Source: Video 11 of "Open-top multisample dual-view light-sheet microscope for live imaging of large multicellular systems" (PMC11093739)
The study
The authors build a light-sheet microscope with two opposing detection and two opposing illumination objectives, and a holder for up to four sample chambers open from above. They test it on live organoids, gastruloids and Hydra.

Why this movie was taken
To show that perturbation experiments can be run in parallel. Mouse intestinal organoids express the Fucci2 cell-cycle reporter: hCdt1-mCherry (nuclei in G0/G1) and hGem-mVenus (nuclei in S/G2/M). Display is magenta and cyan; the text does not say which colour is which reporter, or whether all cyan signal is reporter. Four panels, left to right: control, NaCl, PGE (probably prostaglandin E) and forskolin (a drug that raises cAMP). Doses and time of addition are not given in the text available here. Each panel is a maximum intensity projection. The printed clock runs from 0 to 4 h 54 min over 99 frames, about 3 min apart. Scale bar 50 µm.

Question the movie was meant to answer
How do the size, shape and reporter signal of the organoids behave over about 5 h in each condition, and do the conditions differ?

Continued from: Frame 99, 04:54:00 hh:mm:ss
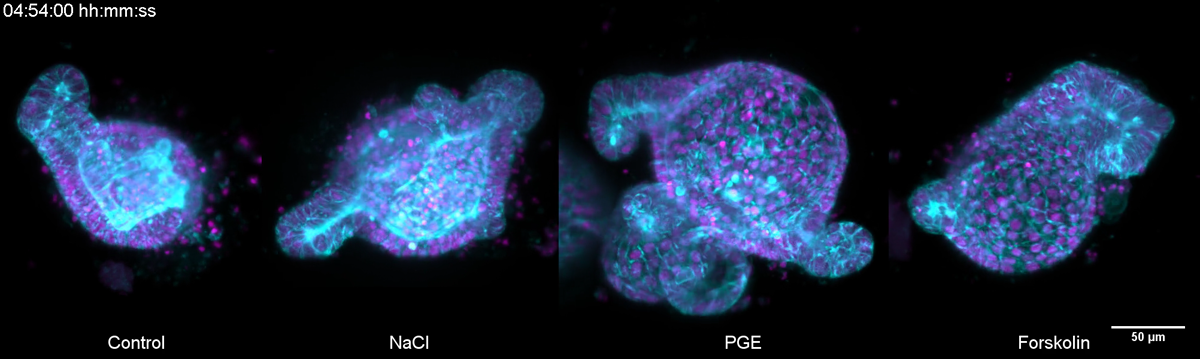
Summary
Each organoid is a closed intestinal epithelium whose volume depends on secretion into the lumen, sealing by junctions, and wall tension. All three treated organoids change from about 0:27–0:33 after a flat baseline, so treatment probably arrived then. Forskolin, and probably PGE, raise cAMP, which in other intestinal organoids drives CFTR-dependent fluid secretion (PMC10937908); prostaglandin E2 is known to inflate mouse intestinal organoids within 15–30 minutes (PMC11999871). Here, both lumens fill, the central, villus-like cells flatten and their nuclei spread, while most crypt-like buds stay columnar. Neither swells steadily. Forskolin peaks at 0:51 at about 1.5 times its starting area, shrinks by 1:03, peaks again at 1:33 and 2:15, deflates until about 3:27, then refills to about its first peak. PGE's centre starts to drop at about 1:21, 1:51, 2:18, 2:36, 3:06 and 3:39, with partial or full refilling between. It is largest at 2:15 and ends well below that, though far above its starting size. One lobe of its lower bud collapses abruptly at 2:39, 3:15, 3:45 and 4:30. Slow filling with abrupt loss fits steady secretion against a leak that opens and reseals, although contraction is possible. NaCl shrinks by about 6% by 0:45, stays small until about 1:00, and regains its size by about 1:57. Control keeps its shape.

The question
The movie answers this partly. Size and shape clearly differ: at 0:54 and 2:18, PGE and forskolin have rounded, thin central walls, while control stays folded with a bright lumen and within about 3% of its starting area. NaCl shows a small, reversible shrinkage that fits osmotic water loss and recovery, then luminal clearing and slight bud remodelling, ending about 5% larger than it began. At 3:27 forskolin is compact again, so the response depends on when it is sampled. Reporter signal is not resolved: mCherry-type nuclei become distinct as walls stretch and lumens clear, and the other channel also marks borders and luminal material, so no cell-cycle change can be claimed. One organoid per condition, with unknown doses and only inferred addition times, limits the comparison.

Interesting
1. PGE and forskolin repeatedly lose volume and recover. This could be a pressure-limited leak that reseals, or active contraction. I am confident of the cycles, moderately of the leak. Nucleus-free material appears outside the same part of PGE's upper-right wall after the drops at 1:24 and 1:51, and a thin, nucleus-poor rim lies nearby from 2:18 to 2:36. Dextran loaded into the lumen, with a junction marker, should reveal leaks; blebbistatin would test contraction.

2. Central cells flatten while PGE's right bud and forskolin's right lobe stay tall. In other organoids, mature buds resist inflation through actomyosin tension (PMC11999871); less exposure to pressure is an alternative. I am fairly sure of the pattern, less of the cause, since PGE's lower bud does distend. Local laser ablation and myosin imaging would compare tension.

3. One lobe of PGE's lower bud keeps its own timing: it falls with the centre at 2:39, but fills or empties against it later (4:03, 4:30), while the rear lobe stays open through the first three collapses. This suggests partly separate lumens. I am moderately sure, because overlap in projection hides the connections. Three-dimensional lumen segmentation and dye injected into one compartment would test it.

